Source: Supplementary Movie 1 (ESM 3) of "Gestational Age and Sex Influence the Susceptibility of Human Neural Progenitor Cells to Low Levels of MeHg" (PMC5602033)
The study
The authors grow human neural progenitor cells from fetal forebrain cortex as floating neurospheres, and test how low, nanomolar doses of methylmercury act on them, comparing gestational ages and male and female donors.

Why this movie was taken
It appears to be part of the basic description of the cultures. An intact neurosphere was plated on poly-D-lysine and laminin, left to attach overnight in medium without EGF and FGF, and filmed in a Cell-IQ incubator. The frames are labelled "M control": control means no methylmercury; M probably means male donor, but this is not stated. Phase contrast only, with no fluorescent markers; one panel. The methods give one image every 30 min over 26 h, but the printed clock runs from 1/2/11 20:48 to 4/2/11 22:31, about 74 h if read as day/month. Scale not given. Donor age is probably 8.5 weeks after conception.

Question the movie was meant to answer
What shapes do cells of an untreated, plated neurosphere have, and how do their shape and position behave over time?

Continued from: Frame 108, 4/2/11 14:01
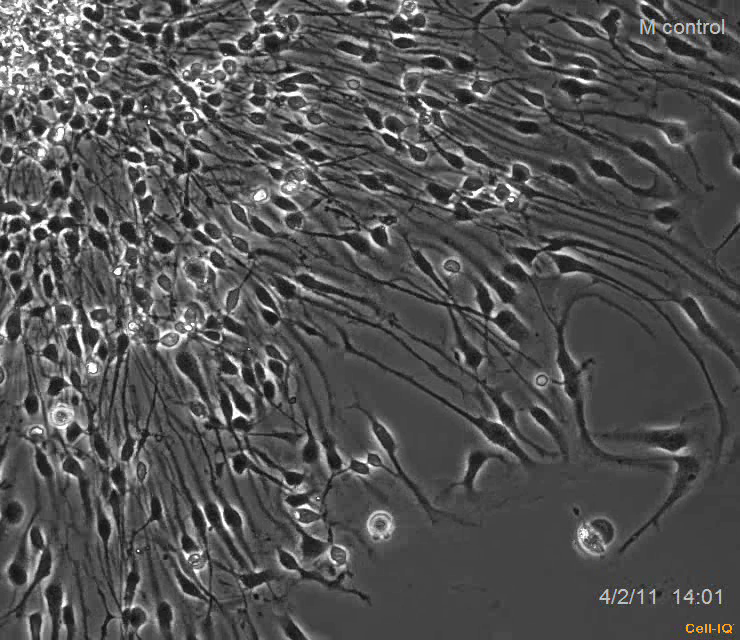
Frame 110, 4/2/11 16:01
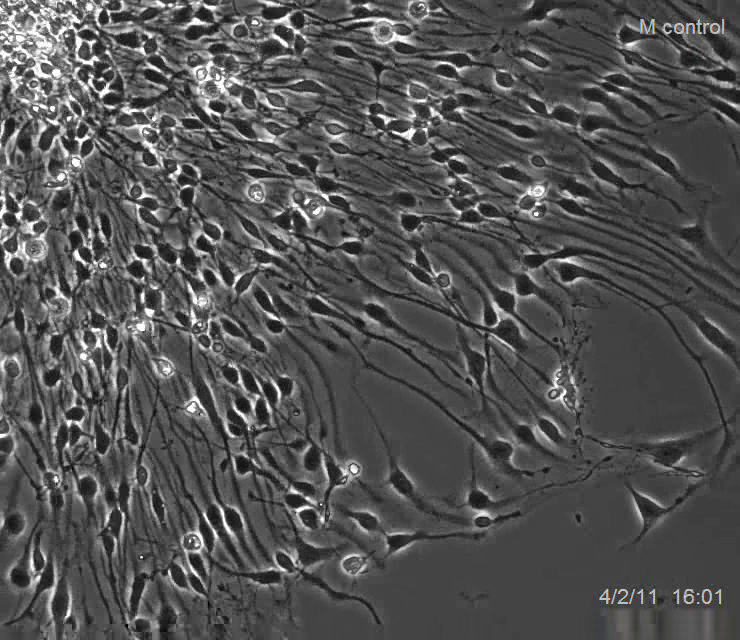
The sphere at the lower fringe completes a division: it lengthens and becomes lumpy by 15:01, and two spreading cells take its place by 16:01, one with a long outward process. This settles the earlier doubt in favour of mitosis and shows that daughters can regain polarity within about an hour.

The branched flat cell outside the sheet probably dies. It still spans the gap at 15:01, but by 16:01 only a small, bright, blebbed cluster and beaded remnants trace its former body and arms. Cytoskeletal collapse during apoptosis would explain this abrupt fragmentation; extreme mitotic rounding, which also leaves retraction fibres, is less likely. The collapsed pioneer is gone by 15:01, probably detached, consistent with lost viability.

Migration continues around these losses. The newcomer advances its body into its leading arm and becomes three-pointed by 16:01, while a fringe spindle slides outward along its own process. Death in untreated cultures therefore appears part of their baseline behaviour.

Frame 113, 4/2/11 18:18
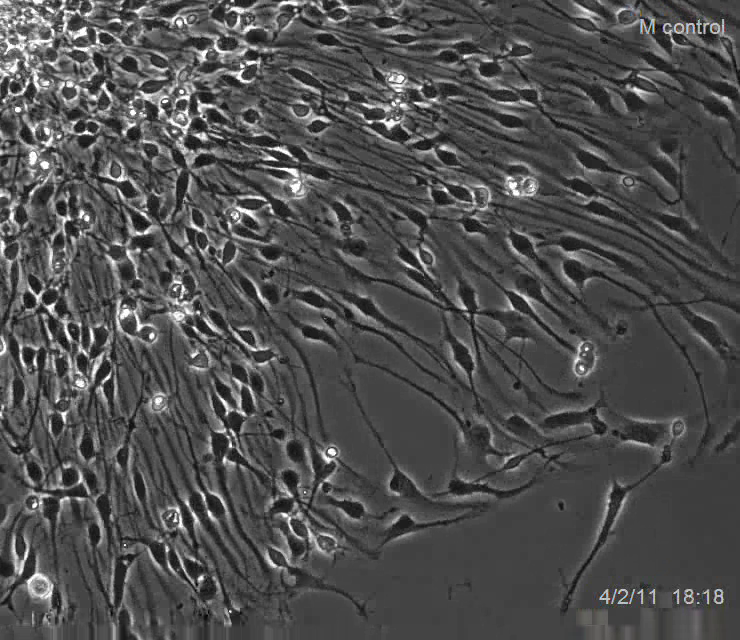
Processes spanning the gap now probably serve as two-way tracks for small, compact, perhaps neuronal cells. One small oval body, possibly the one that had leaned against the branched flat cell, is in the gap at 17:01, lies farther out along a long process by 18:01, then nearer the newcomer's tail 17 minutes later. Another appears to move outward along the lower fringe's processes by 17:01 and fall back by 18:01. Hourly views leave both identities uncertain.

The newcomer withdraws its side arm and lengthens one process over open laminin, regaining a bipolar form. The free spindle shortens and broadens while a follower advances to its rear, so contact with the sheet is probably restored.

The branched flat cell's death is less certain than I said: its blebbed cluster has become two apposed, similar-sized lobes and the beaded strands have gone, so late division is possible, although neither lobe has re-spread. Higher in the outgrowth, a bright, blebbed cluster persists, favouring death. A large sphere at the lower edge by 18:01 may be entering mitosis.

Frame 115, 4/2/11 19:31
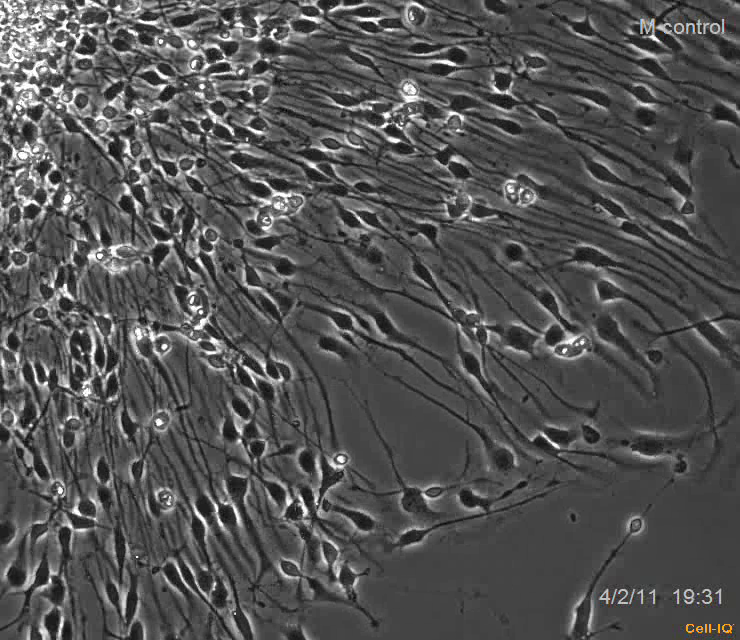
A small, compact cell now appears to travel outward on a neighbour's trailing process, strengthening the track idea. The oval body beside the free spindle stays there at 18:31, but by 19:31 it sits well along the newcomer's tail. A moving swelling of the tail itself remains possible. The newcomer slides its body far along its own leading process, leaving that tail stretched thin, whereas the free spindle stays put and looks flatter. Behind them, a lower-fringe cell greatly lengthens its outward process while its body hardly moves.

The sphere at the lower edge turns lumpy by 18:31 and is replaced by dark bodies by 19:31, fitting mitosis, though the split is unseen. Near the core, another cell appears rounded by 18:31 and gives way to a bright, irregular group, which could be daughters or a stressed cell.

The remnant of the branched flat cell has turned but still has not re-spread after more than three hours, tipping the balance back toward death.

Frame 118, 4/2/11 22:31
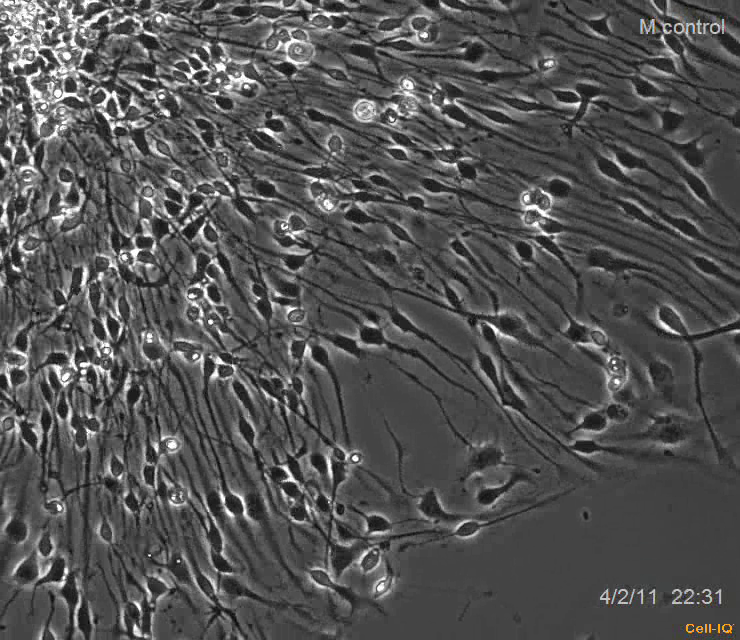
The outer cells' bodies now catch up with processes laid down earlier. At the lower fringe, the cell that lengthened its outward process while its body waited slides along it through every view, drawing out a long tail. Another, higher in the outgrowth, follows its own curved process just as steadily.

The newcomer's tail has lost its link to the sheet by 20:31. The oval body on it moves farther outward, then lies back beside a second, dark compact body at 21:31. This reversal favours small cells riding the tail, although swellings carried by a recoiling process remain possible. All have left view by 22:31. The free spindle stays put, flat and ragged.

A round cell at the lower edge is lobed at 21:31 and replaced by two elongating bodies at 22:31, fitting division. New spheres higher up may follow. The flat cell's probable remnant is displaced but still clustered, further favouring death.

Over these 74 h, untreated cells keep changing shape, position and contacts, with mitosis and probable death as baseline.

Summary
The untreated neurosphere turns from an anchored ball into a radial sheet. Cells send leading processes over laminin, grip with fan-like tips, and move their bodies along later, probably by actomyosin and motor pulling. At 1/2 20:48 elongated cells and thin lamellae ring a dense core, and the outgrowth roughly doubles its reach by 2/2 4:18. By 2/2 11:12 a first cell has left the sheet. By 3/2 1:05 bodies are filling in behind older processes and the core has thinned. Progress stays stepwise and reversible, with arms branching, withdrawing and regrowing and free cells even reversing their polarity.

Cells also divide without EGF and FGF from the first night onward: they round, cleave and re-spread, clearly near the core (2/2 4:18 to 4:48), among the outer processes (2/2 11:12 to 11:44) and at the lower fringe (4/2 14:01 to 16:01). Rounding lasts from about one hour to more than five before the split. One pioneer collapses by 3/2 18:01, grows a swelling dark bleb from 22:01 and is gone by 4/2 15:01, probably dead. By 4/2 22:31 a dense, process-linked sheet has replaced most of the open laminin near the sphere, while some gaps remain.

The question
The movie answers this partly, though clearly for shape and motion. Cells are bipolar spindles with long processes, broad flat or multi-armed cells, compact bodies with thin processes, and temporary spheres. One cell can pass through several of these forms, so a single image does not define a cell type. Frames at 1/2 20:48, 3/2 1:05 and 3/2 22:01 show the range; 2/2 11:12 to 11:44 and 4/2 14:01 to 16:01 show spheres becoming two spreading cells. Position is also labile: bodies wait for hours, slide, reverse or lose contact. Human neural progenitors plated on laminin without growth factors elsewhere gave radial glia-like, multipolar and small migratory neuronal forms (PMC2951355), which resemble these, but this movie cannot identify neurons, glia or progenitors, and one sphere under one condition gives no population rates. The 74 h clock disagrees with the stated 26 h, so speeds are provisional.

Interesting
1. Leadership may be a temporary state. Between 4/2 5:01 and 14:01 a cell follows the free spindle's tail, passes it and leads. Small bodies also seem to ride processes: on 3/2 between 2:35 and 6:35 one moves back along the neuron-like cell's process, then out along a neighbour's, in half-hourly views. I am fairly confident of the exchange and of that ride, less so of the late ones, where moving swellings of a tail could mimic it. Sparse membrane and nuclear labelling, with N-cadherin or integrin blocking, would test both.

2. Body jumps and division may be separate programmes. The first pioneer jumps between 2/2 8:48 and 9:18 without dividing in the next two hours, whereas the lower-fringe cell withdraws its process and divides almost in place. Human outer radial glia jump and then divide (PMC7467727), while full process withdrawal before division was typical of symmetric divisions in plated human progenitors (PMC2951355). Confidence is moderate; track nuclei at minute intervals, then stain for SOX2, HOPX and DCX.

3. Long mitotic rounding is easily mistaken for stress. Several cells stayed round for four to five and a half hours and then split, while others took about an hour. Repeated imaging, weak attachment or growth factor withdrawal could slow them. Confidence is fairly high for the delay, low for its cause; a chromatin label with and without EGF and FGF would test it.

4. Lost contact may reduce survival. The two best-followed probable deaths were cells outside the sheet, yet other free cells stayed active. Confidence is low; compare caspase reporters in isolated and connected cells, with and without trophic factors.

